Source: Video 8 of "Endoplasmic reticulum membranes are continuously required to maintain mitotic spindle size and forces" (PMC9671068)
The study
The authors inject proteins into living Drosophila syncytial embryos to perturb the ER acutely during mitosis, and test whether this affects the spindle.

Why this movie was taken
It compares microtubule growth in two metaphase-arrested embryos. Both were first injected with UbcH10 C114S, a dominant-negative protein that blocks anaphase onset, then with buffer (left, control) or cytATL (right), the cytosolic domain of atlastin, a dominant-negative reagent against ER membrane fusion. One spindle is shown per panel, in greyscale. According to the text the marker is EB1-GFP, which sits on growing microtubule plus ends and appears as moving speckles. The caption instead names β-tubulin-GFP and mentions bleaching and top/bottom panels; this looks carried over from another movie, so the marker is not fully certain. Printed clock (min:s) 00:00 to 10:00, probably counted from the second injection; 451 frames, about 1.3 s apart by the clock (caption: 1 per s). Scale bar 10 µm.

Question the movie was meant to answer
How do spindle microtubules behave over time after cytATL injection compared with buffer, and does their growth differ?

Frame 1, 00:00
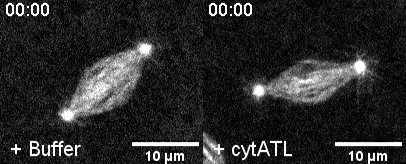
Each panel shows one mitotic spindle in the shared cytoplasm of a syncytial fly embryo, where many nuclei divide without cell membranes between them. Two centrosomes nucleate microtubules, which also arise within the spindle, and motors and crosslinkers gather them into a bipolar array around the chromosomes. At metaphase the spindle keeps its length while its microtubules turn over: plus ends grow and shrink, and tubulin fluxes toward the poles. In these embryos, layers of ER membrane are known to envelop the spindle; neither they nor the chromosomes are labelled here. UbcH10 C114S stops the APC/C from triggering anaphase, so the spindle should hold in metaphase while cytATL blocks atlastin-driven ER fusion. Any difference from buffer would then suggest that ER organisation feeds back on microtubules.

Both spindles start bipolar and comparable, about 15 µm from pole to pole, with intense centrosomes and fibre bundles bowing around the spindle middle. The cytATL spindle is slightly slimmer, with faint astral microtubules at one pole, but that could be ordinary variation between embryos. If the marker is EB1-GFP, the grainy signal along the fibres is probably many growing plus ends, and the bright poles mark dense nucleation; one still cannot show growth, or rule out tubulin.

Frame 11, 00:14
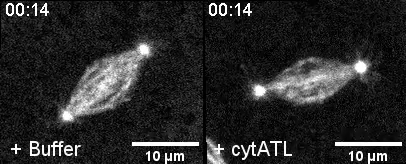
Both spindles hold a dynamic steady state: their microtubules turn over while the overall structure persists. In buffer and in cytATL the centrosomes stay about the same distance apart and neither spindle elongates, as expected with the APC/C blocked, though 14 s is too short to show that the arrest is lasting. Inside that fixed outline, the bright grains and streaks between the poles are not merely flickering: in both half-spindles of both embryos they move on average from the pole toward the equator, at roughly 0.2–0.4 µm/s. That is the direction in which plus ends grow. Tubulin flux in fly embryo spindles runs the other way and much more slowly, about 0.05 µm/s (PMC3080273). The movement therefore favours EB1-GFP on growing tips over labelled tubulin.

Astral signal also comes and goes, as faint, short-lived tufts at both cytATL poles and more weakly at one buffer pole, which fits the same reading. I see no sustained effect of cytATL yet; the stronger asters were there from the start.

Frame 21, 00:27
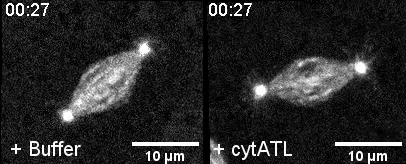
Both spindles remain in the same steady state: their poles stay about 15 µm apart while the microtubules between them keep remodelling. In the buffer spindle, a dark gap between the bundles along one flank lasts several seconds, then becomes less distinct. The cytATL spindle keeps a similar oval gap near its middle, bordered by bowed bundles. These gaps probably lie where chromosomes or sparse microtubules separate neighbouring fibres, so the bundles outlast the individual growing ends within them.

The cytATL asters now look like a maintained population rather than occasional tufts. Individual rays change within seconds, but both centrosomes repeatedly carry short radial signal, while the buffer centrosomes show only a faint fringe. That fits continual nucleation with brief outward growth. The contrast could reflect more astral growth under cytATL, but a difference in focal plane or background could also produce it, and it was partly there at the start, so it is not yet a response over time.

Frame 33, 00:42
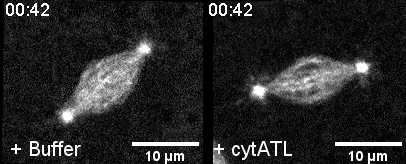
Both spindles still hold their metaphase form while their microtubules turn over. In buffer the poles do not move, yet the streaks between them are redrawn every few seconds and the gaps along the flanks blur, as if individual ends grow past while the array persists. The cytATL spindle keeps its bowed bundles and oval gap longer. Its poles end perhaps half a micrometre farther apart, too little to call elongation or anaphase because slight tilt or a shift in centrosome shape could do the same.

The cytATL asters grow in bursts: one centrosome throws out a broad fan of rays at 00:32, most of it gone by 00:35. Between 00:40 and 00:42 a streak beside that pole reaches from about 2 to 3.5 µm outward. If it is one microtubule, its tip advanced at roughly 0.5 µm/s, plausible for plus-end growth in these embryos. Buffer poles again show only faint, brief rays, but this contrast still predates any visible response to cytATL.

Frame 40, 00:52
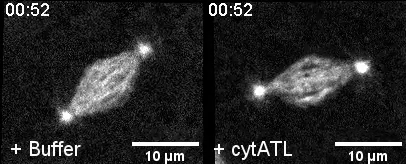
Both spindles stay in metaphase-like steady state, with bundles reorganising inside an unchanged frame. The centrosomes hold their separation in buffer and in cytATL, so the slight lengthening noted earlier under cytATL has not progressed, which argues against anaphase-like elongation.

Under cytATL, the bundle along one flank brightens and separates from its neighbours from about 00:50, with dark slits opening beside it. Crosslinked fibres there may be gathering more growing ends, but a small roll of the spindle through the focal plane could also bring this bundle into view. In buffer, the fine grain gives way to longer pole-directed streaks by 00:52, perhaps for similar reasons.

The cytATL asters stay short-lived: rays are clear at 00:44 and reduced to a faint fringe by 00:52, when both buffer centrosomes also show short rays. The aster difference therefore narrows at this moment. Astral output fluctuates in both embryos, and a cytATL response is still not evident.

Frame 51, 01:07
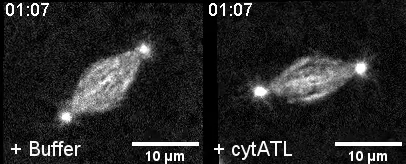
Both spindles keep turning over their microtubules inside a stable metaphase frame. The poles stay about 15.5 µm apart in buffer and in cytATL, and the slight extra length seen earlier under cytATL is no longer evident, so it was probably tilt or a change in centrosome shape.

The cytATL centrosomes renew their asters within seconds: several rays surround both poles at 00:55, thin by 01:00, and are clear again at 01:07. The narrowing at 00:52 was therefore a lull. Buffer centrosomes show mostly a short fringe, so the difference persists without clearly growing, and still cannot be assigned to cytATL.

Inside the buffer spindle, grainy signal at 01:02 gives way to a brighter pole-directed streak near the middle by 01:05–01:07, perhaps growing ends clustered along one bundle. Under cytATL the flank bundle and its dark slit last the whole interval, which favours a stable bundle over a momentary roll, though a lasting tilt remains possible.

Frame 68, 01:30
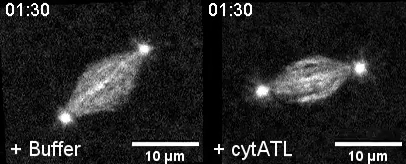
Both arrested spindles keep their bipolar form while microtubules inside them are reorganised. In buffer, the central bundle repeatedly loses and regains growing ends: its streak is strong at 01:11, breaks into grain by 01:22, then returns and by 01:30 runs from near one pole past the spindle middle. Its return along nearly the same line suggests that a crosslinked bundle guides successive ends, although focus could contribute.

The cytATL spindle shows several separate bundles with dark slits between them, and the flank bundle has now persisted for about 40 s. Its poles draw about 0.4 µm closer, in small steps, while the buffer poles do not. Slight inward sliding or reduced microtubule growth could do this, but so could tilt, and the change is no larger than earlier wobble.

Under cytATL the asters still pulse, with longer rays at one pole at 01:22 and mostly a short halo by 01:30. Buffer centrosomes also send out brief rays, so sustained divergence in growth is not yet evident.

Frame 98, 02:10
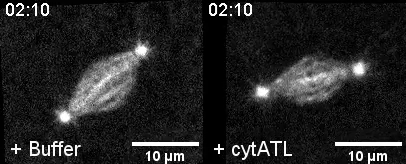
Both spindles stay arrested and bipolar while their bundles gain and lose growing ends. The cytATL flank bundle is bright until 01:37, weaker from 01:44, and only a diffuse strand by 02:10, while a streak along the spindle middle keeps reappearing. Fewer ends may be entering that bundle, or it may be rolling out of focus. In buffer, the central bundle brightens again from 01:57 and a second, slit-bordered bundle emerges along one flank, so separate bundles with dark gaps are not peculiar to cytATL.

The buffer poles draw in from about 15.6 to 15.1 µm, mostly after 02:00, while the cytATL poles shift by only 0.2 µm, near measurement error. The small inward movement seen earlier under cytATL therefore looks like variation that control spindles share, through tilt or slight sliding.

Asters burst at both cytATL centrosomes at 01:37–01:44 and then subside; by 02:10 the buffer poles carry clear short rays too. No lasting difference in growth has appeared.

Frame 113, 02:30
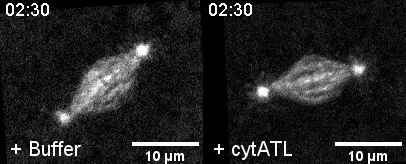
Both arrested spindles still hold their steady state, and bundles and centrosomes fluctuate within it. The buffer central bundle stays a near-continuous line through 02:27, then breaks into short bright segments by 02:30 as slits reopen along one flank. Its repeated loss and return fits waves of growing ends on a lasting track. The cytATL spindle turns diffuse at 02:17–02:20, then resolves into several parallel bundles by 02:27–02:30, so its bundle architecture has not been lost.

The buffer poles return to about 15.5 µm apart, so their earlier approach was reversible wobble; the cytATL poles stay near 14.8 µm.

Single centrosomes dim independently: one cytATL pole briefly at 02:14, the other from 02:20 onward, and one buffer pole at 02:30. Local nucleation may fluctuate, but a pole tilting out of focus is at least as likely. The dimmed cytATL pole still shows rays at 02:24–02:27, so it probably continues to nucleate. No sustained cytATL effect on growth is evident.

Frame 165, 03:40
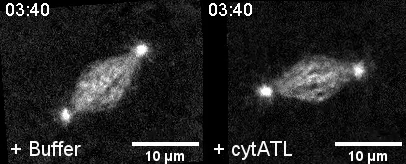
Both arrested spindles are now shortening slowly. The buffer poles draw in from about 15.5 to 15.0 µm and the cytATL poles from 14.8 to 14.3 µm, in small steps. I had read the cytATL approach as wobble shared with the control, but it has not reversed since 01:07 and now totals about 1.3 µm, so it looks more like a real trend. Subunit loss at minus ends slightly outpacing plus-end growth and outward sliding could cause this, though progressive tilt remains possible. Buffer shortens just as much here, so this need not be a cytATL effect.

The link between centrosome and spindle body weakens mainly in buffer: one neck drops from about 70% to 50% of the body's brightness from 02:30 onward, and the centrosome beside it dims too, so that end is probably tilting out of focus rather than losing fibres. Under cytATL the body ends more bluntly at one pole at 03:17–03:26, but on average its necks and its width of about 6.5 µm barely change, so no lasting loss of bridging microtubules is shown. Bundles keep remodelling, and the cytATL asters are clear at 02:42–02:52 but weaker later, while buffer still sends out rays at 03:27.

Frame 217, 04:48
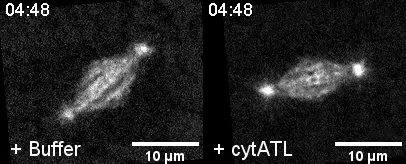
Shortening has almost stopped in both spindles. The buffer poles dip to about 14.7 µm by 04:30 and return to 15.0 by 04:48, and the cytATL poles lose only about 0.2 µm, so microtubule gain and loss, and the sliding forces, are again close to balance. The steady loss I proposed for cytATL looks weaker.

Under cytATL the spindle body instead becomes slimmer after about 04:15, from roughly 6.4 to 5.8 µm across, while the buffer body keeps its width. Outer bundles may be losing microtubules or being drawn inward by crosslinkers, but a focal shift could also do this. Its necks stay dim beside bright centrosomes, which still send out rays at 04:14 and 04:37. A row of small dark gaps now lies across its equator, probably where the unlabelled chromosomes are aligned between the fibres.

In buffer, fibres again taper continuously into one pole by 04:14, so the weaker link there was reversible, while a neck thins at the other by 04:48. Bundles separated by slits fade and reform, sharpest at 04:48. Both buffer centrosomes dim late while the bundles stay clear, suggesting either reduced nucleation or poles leaving focus. A sustained difference in growth is still not established.

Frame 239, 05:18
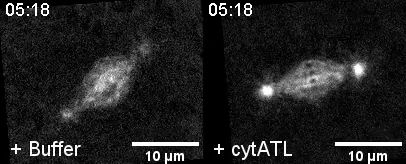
Both arrested spindles hold their pole spacing, but the cytATL body goes on shrinking and the buffer spindle suddenly loses signal at the end. In buffer, the central bundle keeps gathering growing ends beside a lasting slit, strongest at 05:04–05:12. One centrosome recovers brightness while the other stays dim, as a tilted axis would produce. At 05:18 both centrosomes are faint, the necks are thin and the bundles blur into a smaller body, although the poles remain about 15 µm apart. Spindle microtubules in fly embryos turn over within seconds, so abrupt depolymerisation is conceivable, but poles and fibres dim together in a single step of about 1 s, which more likely means that the spindle has shifted out of the focal plane.

Under cytATL the poles stay about 14 µm apart while the body shortens from roughly 10 to 9 µm. Bright centrosomes, with rays clearest at 04:58, show that nucleation continues, and small dark gaps persist among the central fibres. Its plus ends still advance toward the equator at about 0.3 µm/s, the same as in buffer, so this shrinkage is not accompanied by slower growth. The final dimming in buffer cannot be credited to either injection.

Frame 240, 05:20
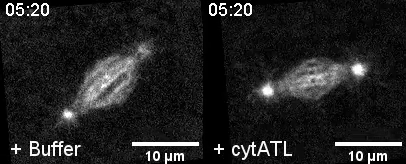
The buffer spindle was not dismantled: within about 2 s its bundles are sharp again on both sides of the long slit, in the same place as before, and one centrosome is bright with a short astral fringe. At roughly 0.5 µm/s, plus ends would advance only about 1 µm in that time, too little to rebuild bundles several micrometres long. This strongly supports the earlier reading that the spindle briefly left focus, probably carried by movement of the embryo's cytoplasm. EB1 can leave and rebind tips within seconds, but losing it everywhere at once and regaining it so fast is less likely. The other centrosome stays faint, so the spindle axis is probably still tilted, with that pole out of focus; the poles remain about 15 µm apart.

The cytATL spindle is essentially unchanged, about 14 µm long with bright centrosomes and only small rearrangements of its central gaps. The contrast at 05:18 therefore says nothing about a cytATL effect on growth.

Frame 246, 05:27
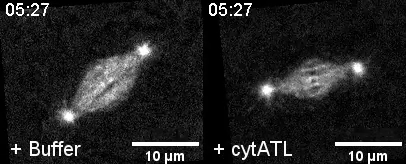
The buffer spindle is again seen with both poles connected to its body, so the arrested bipolar array stayed intact. Its faint centrosome brightens from 05:21 to full strength by 05:24, mostly in one step, while both necks fill with fibres and the poles stay about 15 µm apart. Renewed nucleation would not be expected to fill both necks within about 2 s, so the spindle has probably come level with the focal plane, as the tilt reading predicted. One neck was dim beside an already bright centrosome, so the dim necks I noted under cytATL need not mean fewer bridging microtubules.

Beside the slit, the buffer bundle carries a long streak at 05:21–05:22, then breaks into short bright segments as the slit shortens. Growing ends may be redistributing, but the focal change alone could do this.

The cytATL spindle stays about 14 µm long, with central gaps between parallel bundles and brief rays at one pole at 05:24–05:26. No new cytATL effect appears.

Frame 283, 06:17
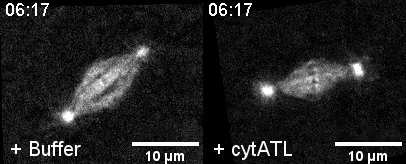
The cytATL spindle body is visibly losing microtubule mass while its poles hold: from about 05:10 to 06:17 it narrows from roughly 5.7 to 4.9 µm and shortens from 9 to 8 µm, although the poles move in only slightly, from 14.2 to 14.0 µm. The buffer body shows no such loss and its poles draw in from about 15.1 to 14.8 µm. Both cytATL centrosomes stay bright and the row of dark gaps at its equator stays visible, so the spindle has not simply left focus. Plus ends nevertheless keep moving toward the equator at just under 0.3 µm/s in both embryos, so fewer or shorter-lived microtubules explain the loss better than slow growth.

One cytATL centrosome changes shape too: already slightly broad, it becomes clearly rod-like across the spindle axis by 06:08–06:17, while the opposite one stays round. Its pericentriolar material may be stretching under astral pulling, or its two centrioles may be starting to move apart. One buffer centrosome also broadens slightly across its axis, so prolonged arrest could be the cause.

In buffer, the slit beside the central bundle persists and by 06:17 a second opens on its other side, while bright segments along the bundles keep shifting. The cytATL asters pulse as before.

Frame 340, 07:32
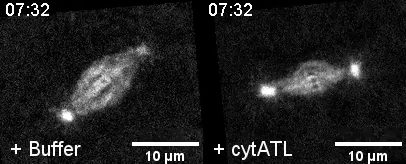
Both arrested spindles stay bipolar, but the cytATL spindle keeps getting smaller while the buffer spindle keeps its size. The cytATL poles draw in from about 14.0 to 13.6 µm, mostly before 06:42, and the body shortens from about 8 to 7 µm. Minus-end loss or fewer new microtubules could do this. Growing ends still advance at about 0.3 µm/s in both embryos, so slower plus-end growth is not the reason. The step in pole spacing is no larger than earlier wobble, but it adds to the shortening seen since 01:07, so the trend I had weakened deserves more weight. The buffer poles stay near 15 µm.

The rod-like cytATL centrosome remains elongated across the spindle axis, apart from brief rounder moments, for example near 07:07. Elongation lasting this long is more than flicker, and fits uneven pericentriolar material or two centrioles lying slightly apart. The opposite centrosome now also lengthens, along the spindle axis, from about 06:50.

In buffer, one centrosome fades to almost nothing by 07:21 and partly returns by 07:32. Its neck fibres persist and the other pole stays bright, so tilt is likelier than lost nucleation. The slits flanking the buffer central bundle endure, though shorter at the end, and its bright segments keep shifting.

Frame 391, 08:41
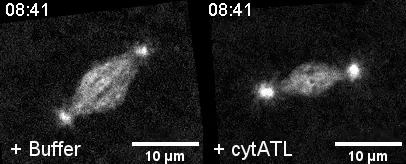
The two spindles now move apart in size: the buffer poles separate from about 15.0 back to 15.5 µm, undoing their earlier approach, while the cytATL poles stay near 13.7 µm and the body between them keeps shrinking, to less than 7 µm long and 4.6 µm across. The buffer recovery shows that a slow change of half a micrometre can be reversible in an arrested spindle, through sliding or through levelling of a tilt.

The cytATL body is separating from its centrosomes. From about 07:55 it ends bluntly and leaves a dim neck of roughly 1–2 µm beside one centrosome, while the other neck is thin by 08:41. Fewer microtubules probably bridge to the poles, because minus ends are no longer focused there or the bridging fibres are lost. One buffer neck is almost as dim, but its centrosome is faint as well, as tilt predicts. The cytATL necks stay dim beside two bright centrosomes, which makes real loosening more plausible.

Both cytATL centrosomes still send out brief rays. One remains elongated across the spindle axis and the other has stretched along it to about 2.4 µm. In buffer, fibres still reach both poles and bright segments shift along the bundles: long streaks at 07:45 become finer grain by 08:41, though short slits remain.

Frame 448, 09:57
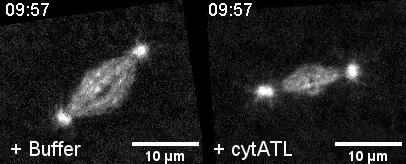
The arrested spindles end the movie in different states: the buffer array has its original size, while the cytATL spindle is much smaller and loosely joined to its centrosomes. Pole-to-pole distance does not change over this interval, at about 15.5 µm in buffer and 13.5 µm under cytATL, and neither spindle enters anaphase.

Under cytATL, the body, now about 6.5 µm long and 4.5 µm across, ends bluntly on both sides by 09:06 and again at 09:57, leaving dim necks beside bright centrosomes. Because both poles are bright, tilt explains this less well, so bridging or focused microtubules have probably been lost. The centrosomes still send out rays at 09:06 and 09:31, so nucleation continues. One stays elongated across the axis and the other along it, up to about 2.5 µm, where it now and then resolves into two lobes about 1 µm apart. Two centrioles may each be organising microtubules there.

In buffer, one neck thins at 09:31–09:45 but refills by 09:57. The slit between its bundles lengthens until about 09:31, then shortens into an oval gap as bright segments shift beside it.

Growing ends still advance from the poles toward the equator at about 0.3 µm/s in both spindles. The small cytATL spindle therefore grows its microtubules at normal speed but maintains fewer, shorter or less well anchored ones.

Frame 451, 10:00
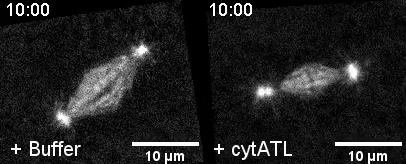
Both arrested spindles finish as they were, bipolar and with unchanged pole spacing, while their microtubules keep turning over. In buffer, the bright grains beside the oval gap are gone within about a second, and the gap is a long slit between two bundles from 09:58 to 10:00. Growing ends probably moved on or stopped growing, although a step that fast could partly be a small focal shift. One buffer neck also dims at 10:00, so loosening as such is not peculiar to cytATL; only its persistence at both ends beside bright centrosomes is.

Under cytATL, both centrosomes still send out short rays, and the body stays blunt-ended beside dim necks. The centrosome that had lengthened along the spindle axis again shows two lobes about 1 µm apart at 09:59–10:00. Two centrioles may each be organising microtubules, or the pericentriolar material may be uneven. The movie ends with a smaller, more loosely joined cytATL spindle whose plus ends grow about as fast as those in buffer.

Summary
In the shared cytoplasm of a syncytial fly embryo, centrosomes and the spindle itself generate microtubules, which motors and crosslinkers hold in a bipolar array. With the APC/C blocked, neither spindle enters anaphase in 10 min, so each is a metaphase array kept up by continual turnover. Growing ends stream from the poles toward the equator in both half-spindles, and outward in the asters. That is how EB1-GFP should behave; the tubulin-labelled spindles of the same study show no such equatorward stream. The buffer spindle keeps its size: its poles start at 15.4 µm, dip to about 14.8 between 04:30 and 06:30 and return to about 15.6. Its sudden dimming at 05:18 was almost certainly a focal shift, as the same bundles were back by 05:20. The cytATL spindle shrinks. Its poles close from 15.7 µm at 00:00 to 14.3 at 03:40 and about 13.6 at the end. From about 04:15 its body also narrows, from 6.4 to 4.5 µm, and from then on shortens from about 10 to 6 µm. Dim necks persist from about 07:55, so fewer fibres probably reach the poles. Its centrosomes stay bright and keep sending out rays, so nucleation continues there.

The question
Both spindles keep growing microtubules throughout, and the speed of growth does not detectably differ. Inside the spindle, the signal moves toward the equator at about 0.30 µm/s in buffer and 0.31 µm/s under cytATL by the printed clock. From the first to the last quarter it changes from 0.32 to 0.28 in buffer and from 0.31 to 0.29 under cytATL. In the asters it moves outward at about 0.36–0.41 µm/s in buffer and 0.43–0.47 under cytATL, so cytATL does not slow it; the weak buffer rays make the higher cytATL value uncertain. What diverges is the amount of spindle: compare 00:00, 04:13, 06:17 and 10:00. Total signal in the central body falls by about 45% under cytATL and 23% in buffer, where bleaching and focus probably account for much of it. Because brightness per area falls to a similar degree in both, the cytATL loss is mainly of area. Fewer, shorter-lived or less well anchored microtubules would fit; slower plus-end growth would not. These are averages over many ends in one spindle per embryo, and they do not count ends or measure how long each one grows. The shrinkage is not unique to this embryo: in another movie of the study, with tubulin and chromosomes labelled, the spindles of a cytATL embryo fall from a median of about 50 to 31 µm² in 9 min while those of a buffer embryo stay near 50. That supports cytATL as the cause more than this movie could alone.

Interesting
First, the cytATL body shrinks far more than its pole spacing, opening a gap at each centrosome. Other cytATL spindles of the study, labelled with tubulin, show the same short bodies with detached poles. Loss of pole focusing or of bridging fibres is likely, and z-stacks with Ncd, Asp or γ-tubulin labelled could test it. I am fairly confident of the change, less so of its mechanism.

Second, the asters persist at full growth speed while the spindle body dwindles. Spindle-borne microtubules, for example those made through augmin, may be more sensitive than centrosomal ones. In the ER-labelled cytATL embryos the membrane draws in around the small spindle and gathers in halos at the centrosomes, so the envelope might also confine the spindle. Short spindles with ER piled at the poles also follow Rab1 loss in fly embryos, where recruitment of key centrosomal proteins is weakened (PMC10690056); whether that happens here cannot be read from centrosomes bright enough to saturate. Confidence is low; counting EB1 tips in each region, with and without augmin, would help.

Third, one cytATL centrosome is rod-like from about 06:10 and the other stretches from about 06:50 and at times shows two lobes about 1 µm apart. Paired dots mark most cytATL poles in the tubulin movie but only a few buffer poles, so centriole separation is plausible. In human cells, mitotic delay causes centriole disengagement that depends on separase and APC/C activity (PMC5474744); with the APC/C blocked here, another cause, such as pulling by asters no longer anchored to the spindle, may be needed. Confidence is moderate for the separation and low for its cause; imaging Asl and Cnn in three dimensions would show it.

